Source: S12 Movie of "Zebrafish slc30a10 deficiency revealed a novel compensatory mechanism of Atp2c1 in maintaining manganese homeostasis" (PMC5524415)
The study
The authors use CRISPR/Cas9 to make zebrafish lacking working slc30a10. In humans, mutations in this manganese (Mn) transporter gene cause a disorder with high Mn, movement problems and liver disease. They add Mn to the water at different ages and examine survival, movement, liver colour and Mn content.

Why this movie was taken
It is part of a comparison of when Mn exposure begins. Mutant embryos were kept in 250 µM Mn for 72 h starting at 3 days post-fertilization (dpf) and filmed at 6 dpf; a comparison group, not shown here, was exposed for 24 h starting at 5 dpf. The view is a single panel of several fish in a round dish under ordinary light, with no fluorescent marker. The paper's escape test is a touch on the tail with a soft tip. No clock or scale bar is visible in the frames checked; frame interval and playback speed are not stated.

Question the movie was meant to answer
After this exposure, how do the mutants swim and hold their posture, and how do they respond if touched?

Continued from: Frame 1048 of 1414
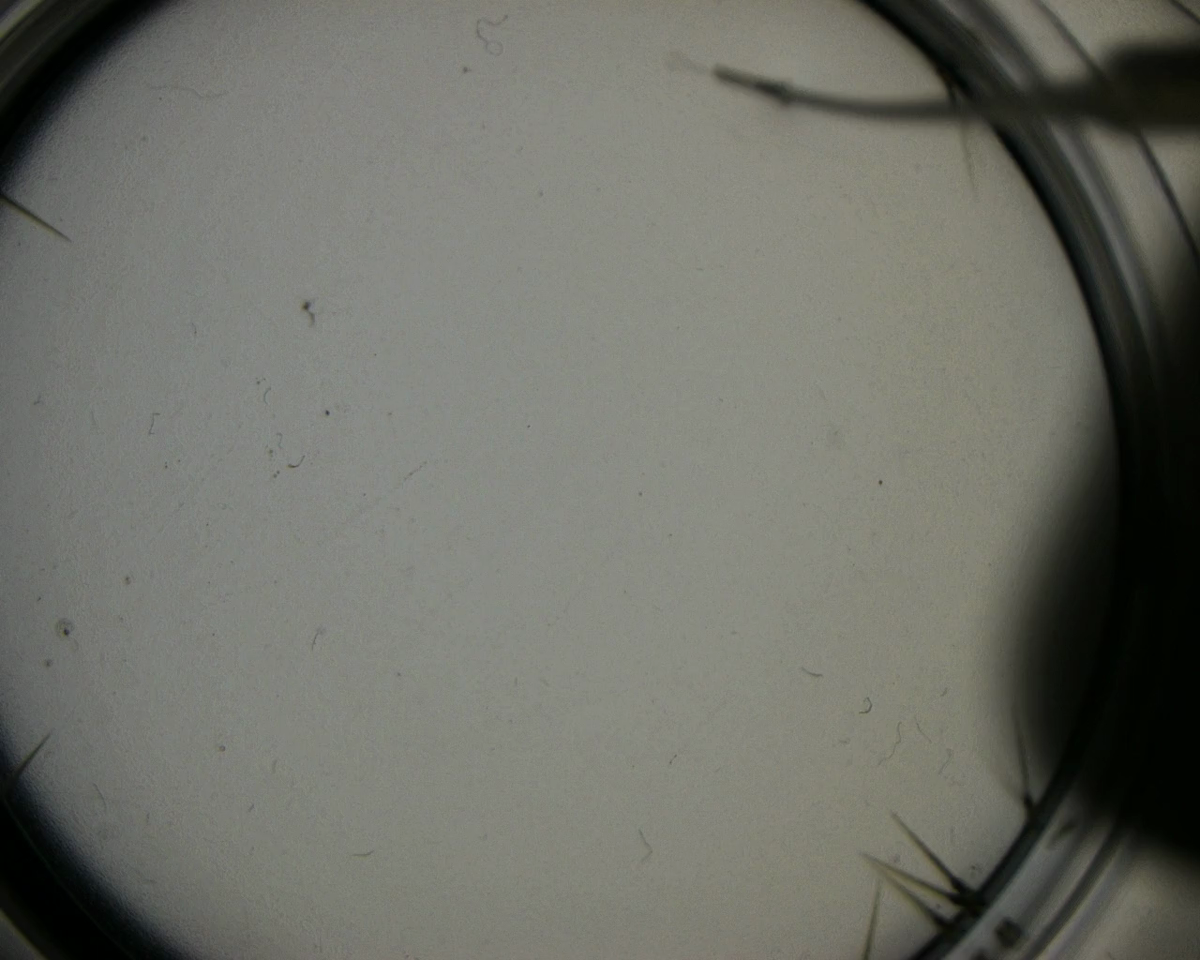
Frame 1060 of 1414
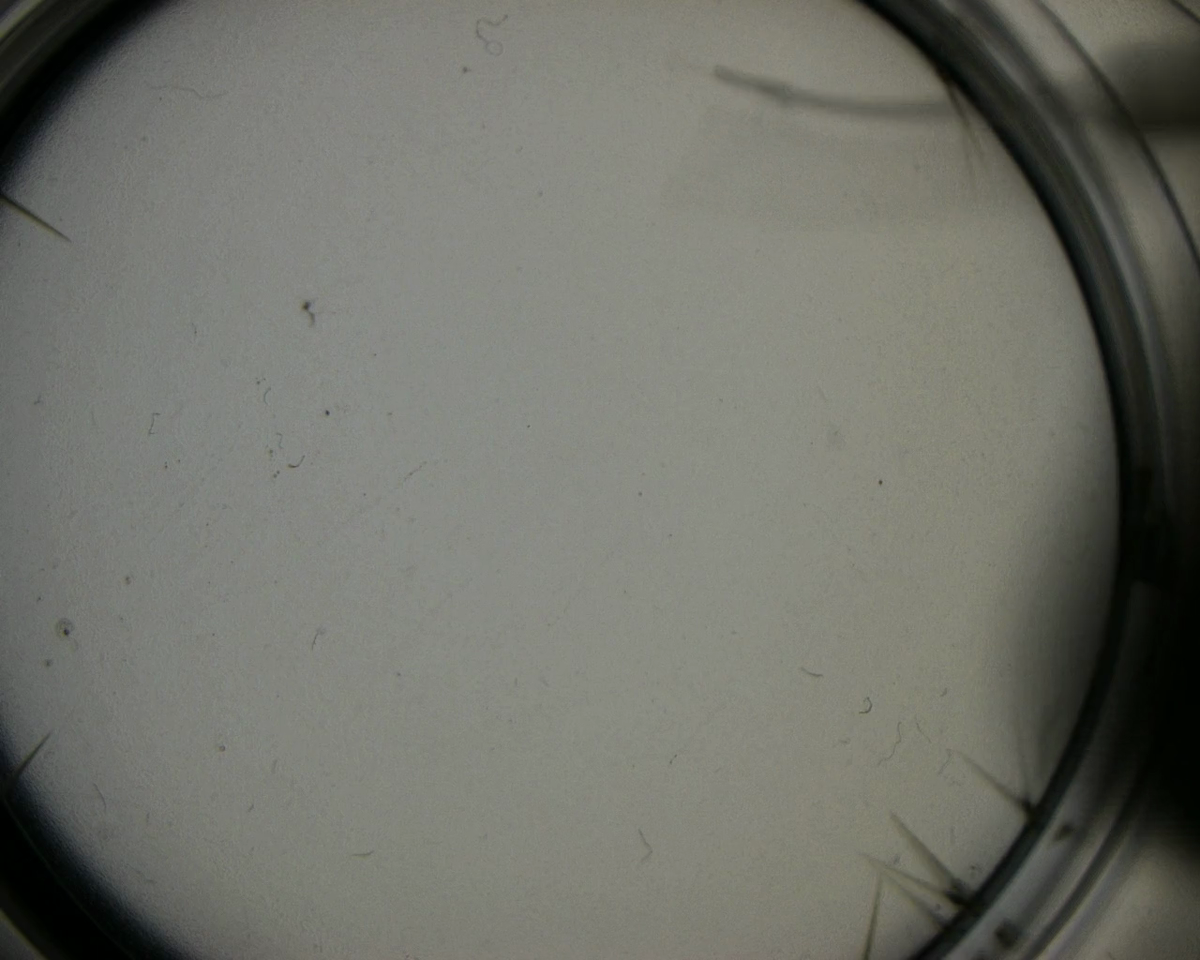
The larva beside the shadow completes its turn on the spot as the hand and probe withdraw. It is the last member of the former cluster. Its head stays against the wall while its tail, seen mid-bend before the shadow lifted, comes to a new angle and the old copy fades. Stronger muscle contraction on one side, driven by brainstem and spinal circuits, would do this. Since the bend began while the shadow was still over it, the later brightening cannot have started it; the deepening shadow, or a vibration reaching the inner ear or lateral line, is more plausible. A spontaneous bout is also possible, since this fish ignored the growing shadow earlier.

The larva beneath the shaft is still at the wall: two faint tail lines meet near its old head position, so it probably swung its tail and did not swim off.

The opposite-wall fish keep their places, while tails in the wall group look paler and may be starting to move. The escaped larva does not reappear, consistent with its having left the view.

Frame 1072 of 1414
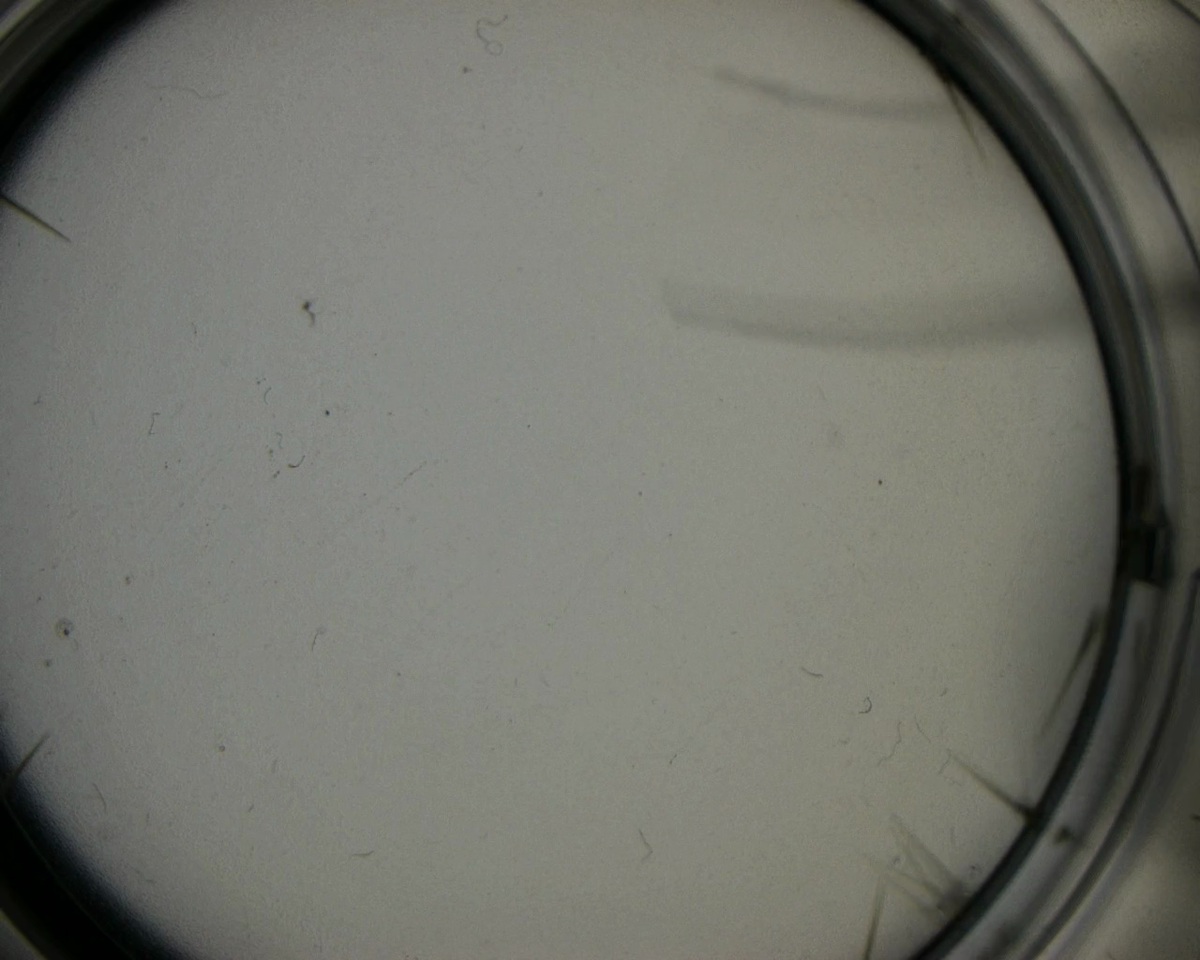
The wall group now breaks its rest: all three tails that fanned out together fade into overlapping copies as the probe sweeps to a new part of the dish, while one neighbour's tail stays put. The tip is far from them, so touch is unlikely. Flow or vibration sensed by the lateral line or inner ear, or the change in light as the hand moves off, could have driven brainstem turning or swimming commands; spontaneous bouts remain possible.

At least one larva has gone far. A straight larva now lies along the wall beyond the one that turned on the spot, and a second dark body shows in the wall's edge beyond it. That stretch was empty when the hand first approached, so both swam in under cover of its shadow, probably from the group. The turning larva rests at its new angle, and the one formerly beneath the shaft shows a single tail line, supporting a completed tail swing. Both opposite-wall fish stay still, so the disturbance again does not rouse every mutant.

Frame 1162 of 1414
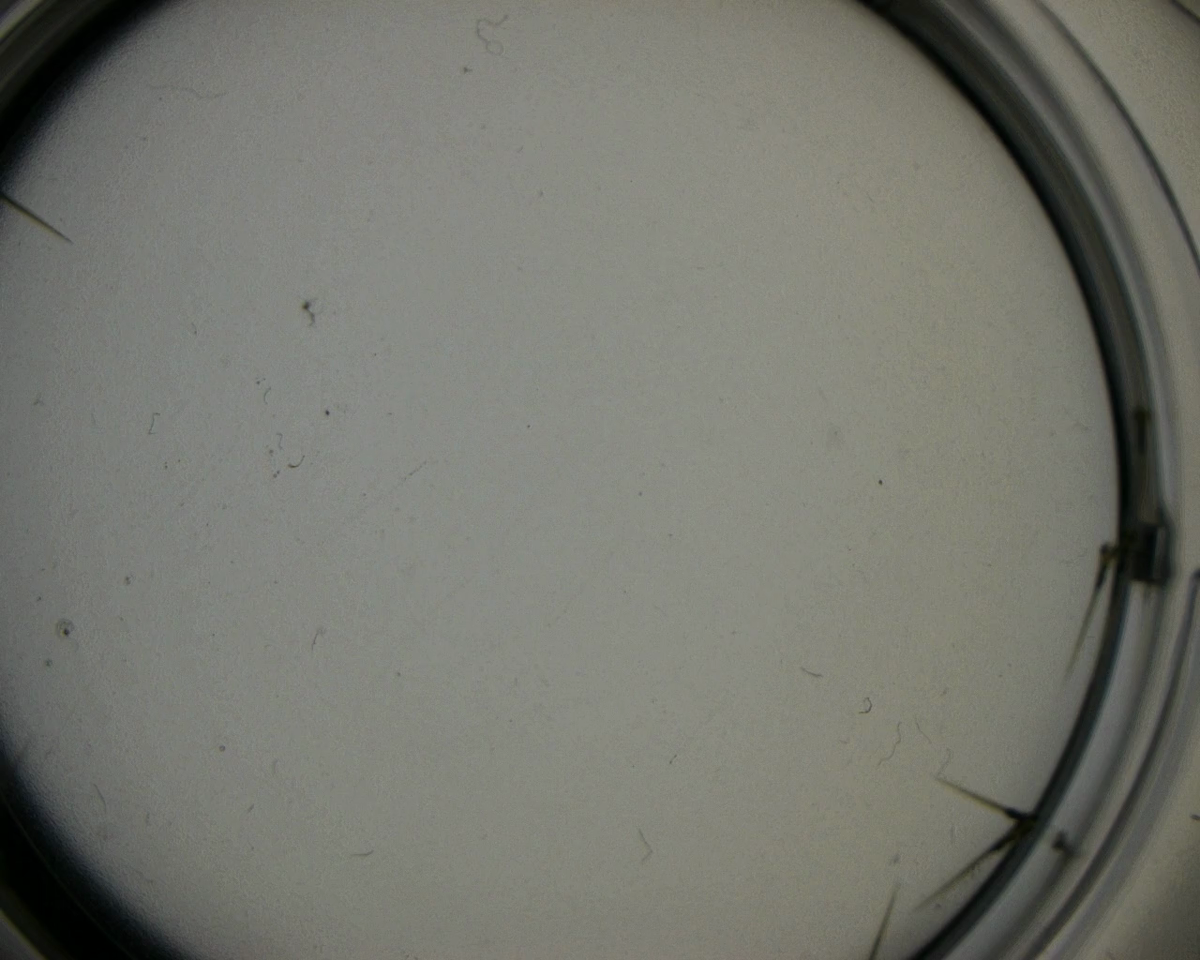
The wall group has dispersed: as the probe leaves the view, its three old tail positions vanish, and only one mutant comes to rest there, straight, its head at the wall beside that of the larva that turned on the spot. The other two probably account for the straight larva and the body in the wall's edge farther along, so several fish turned and swam, and each stopped without repeated bending.

The straight larva along the wall creeps forward by a fraction of a body length, mostly early on, then rests nose-first against the wall. The body beyond it makes a similar small advance. This is swimming in small steps, unless currents nudged them.

Later, the larva formerly beneath the shaft and one opposite-wall fish fade from their places. Neither was touched. Spontaneous bouts fit, though water movement or changing light as the probe withdrew could have prompted them. Where they went, and their posture, cannot be read.

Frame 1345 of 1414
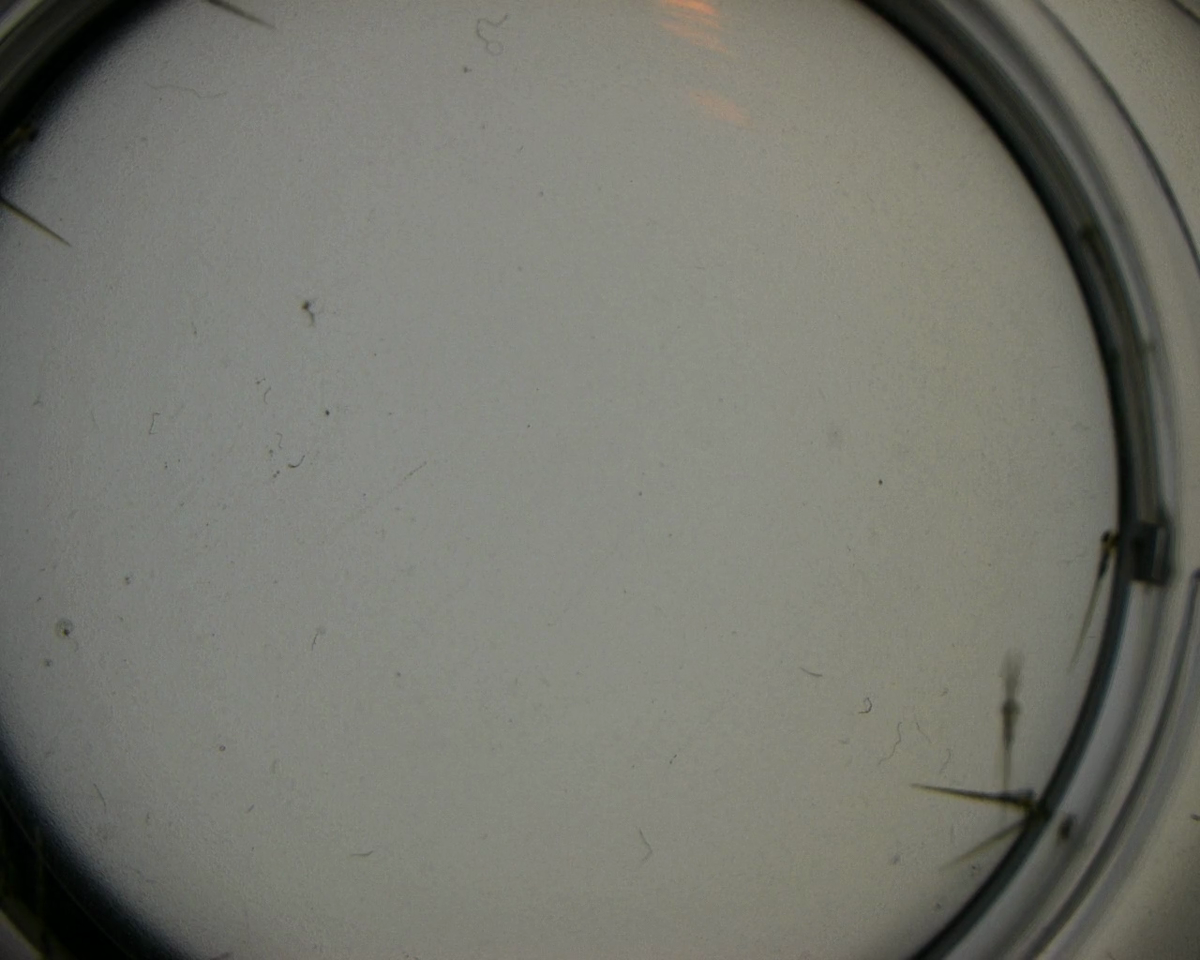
With the probe out of view, the mutants still start their own swimming, so the circuits for untouched bouts continue to work after the touch trials. One bout appears to set off another. The group member that had stayed put through the earlier stir leaves its place and comes along the wall until it lies beside the wall pair. Only then does the larva that had just settled there leave, turn toward open water and advance about 0.8 of a body length. Contact, flow or sight of the newcomer may have driven its brainstem swimming circuit, though coincidence is possible. It rests straight, with both eyes visible from above, then makes a smaller forward step; the two pale copies at the end are successive positions blended together. This move-rest-move pattern fits normal bouts with balance kept.

The remaining neighbour swings its tail slightly, actively or because it was pushed. The straight larva farther along the wall stays nose-first where it was, while the body in the wall's edge beyond it advances in small steps by more than a body length. Near the opposite wall, one larva stays put while a head and another tail come into view, so fish that had left view probably can still swim back.

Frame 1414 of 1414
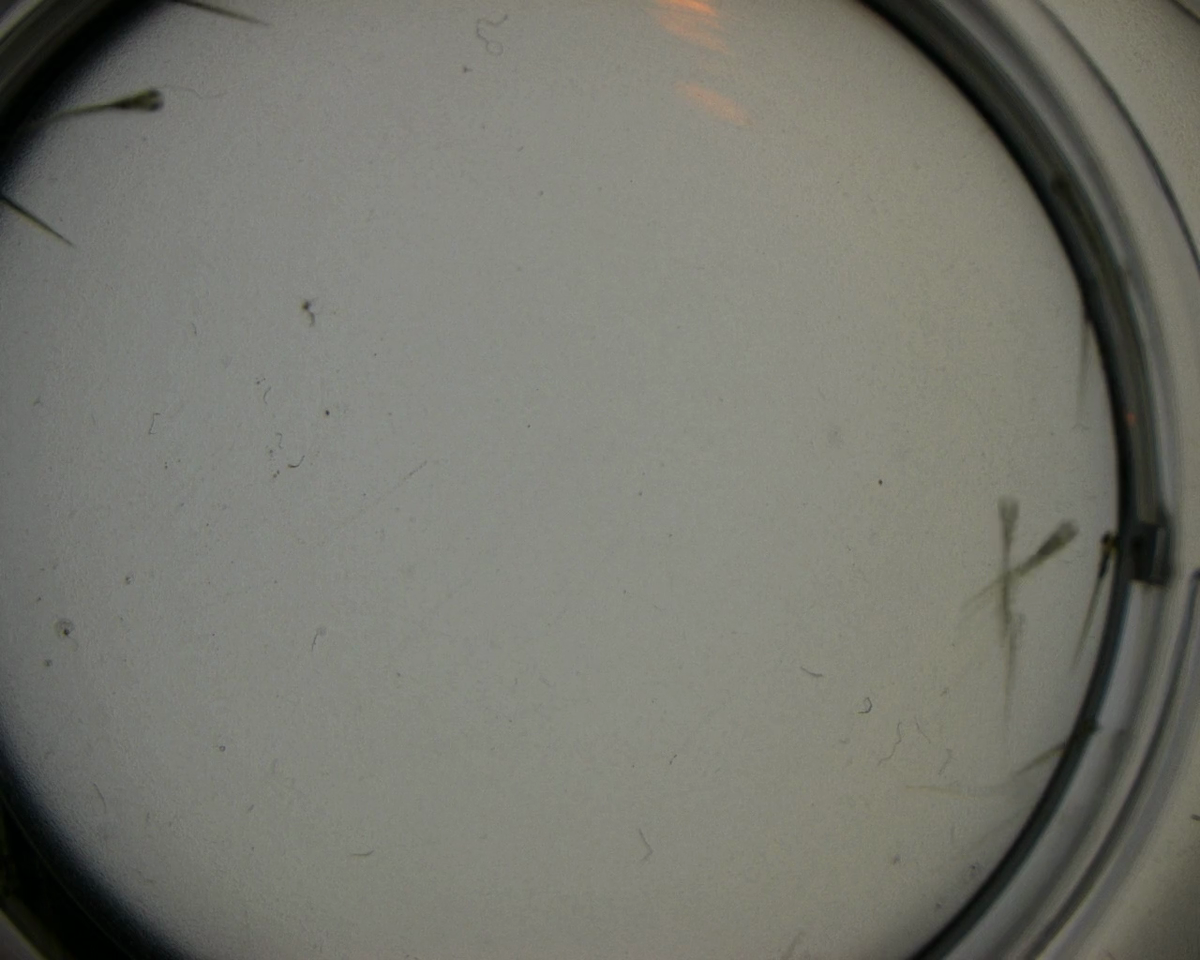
Untouched mutants near the wall swim again, and one bout may set off another. The open-water larva finishes its step and rests straight, both eyes visible. One of the wall pair, apparently the larva that earlier turned on the spot, then leaves, turns and covers nearly two body lengths, ending across the first larva's path. Only after it arrives does the first larva advance about 0.8 of a body length, so contact, flow or sight of its neighbour may have driven its brainstem swimming circuit; coincidence is possible. The other wall larva moves a short way along the wall, while the straight one farther along stays still.

Across the dish, a larva swims out from the wall and rests straight, supporting the idea that fish out of view could still swim.

Overall, these mutants keep spontaneous swimming and generally upright posture, and every larva the probe tip reached moved away at least once, often after a delay. Without timing, and without a measured touch, subtler Mn effects on speed, distance or touch threshold remain unresolved.

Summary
Slc30a10 normally exports Mn from cells; without it, Mn can build up and harm neurons. Swimming and escape need skin sensory neurons, brainstem commands, alternating spinal output and working muscle, while inner-ear input keeps the body upright. These 6 dpf mutants, after 72 h in Mn, make short bouts separated by rest before any probe appears (frames 1–181). A first larva moves away from the tip by frame 367. A second stays still under it (412–457), then leaves by 502. The first larva, retested just after a bout of its own, does not swim when the tip reaches its tail end (613). A third vanishes from under the tip by 682. Two clustered larvae break away together by 787; their neighbour later darts nearly two body lengths to the wall in an S-shaped swim (868–904); a free-swimming larva departs by 1048. Each of these seven fish moved away at least once. Most resting fish are straight, and those seen clearly are upright. Untouched bouts continue after the probe withdraws (1162–1414), and some seem to be set off by a neighbour's arrival (1249–1255, 1390–1402). Real time is unknown.

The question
The movie answers most of it. The mutants swim spontaneously in short bouts (frames 181, 1345, 1414) and generally rest straight with both eyes visible from above, so I see no sustained loss of balance or fixed curling (502, 718). All seven larvae the tip reached moved away at least once, though contact is uncertain from above and two departures, by 682 and 1048, end out of view. Departure often follows a period of stillness, but the study's own controls do the same: an unexposed mutant in S4 Movie stays still for about 2 s by the printed clock with the tip over its tail before turning away, and a Mn-exposed wild-type larva in S7 Movie also waits under the tip. In S8 Movie, by contrast, mutants given the same 250 µM Mn for only 24 h from 5 dpf mostly lie still, many on their sides and some bent. By eye, the fish here resemble the controls. In other work, Mn-treated wild-type larvae float on their sides with curved spines because hair cells transduce poorly (PMC4213728); neither sign is evident here, so hair cells probably still work. Moving fish are blended over many frames, so speed, reaction time, initial bend and touch threshold cannot be measured.

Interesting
1. Larvae often stay still under the tip and then leave abruptly (412–502, 1015–1048). This could mean a raised touch threshold, or merely slow, weak or missed contact. Because unexposed mutants and exposed wild-type fish also wait, slow contact is the better guess. Confidence in Mn involvement: very low. Test calibrated taps with high-speed video in mutants and wild type, with and without Mn, and image Mauthner calcium.

2. Larvae scattered through open water at first (frame 1) are mostly at the wall by 1048. This could be wall preference, an anxiety-like state, or bouts directed outward by the probe. The shift is fairly clear, though some fish leave view; its cause is uncertain. Track whole-dish positions in all groups without probing.

3. Balance and swimming persist after three days in Mn, although one day of the same dose from 5 dpf disables mutants in S8 Movie. Younger fish might adapt, for example by raising another Mn transporter or taking up less Mn; fish lost before filming could also bias the sample. Confidence: the contrast is clear by eye, the mechanism speculative. Measure survival, tissue Mn and transporter expression over both exposures, check hair-cell dye uptake, then knock down candidates.

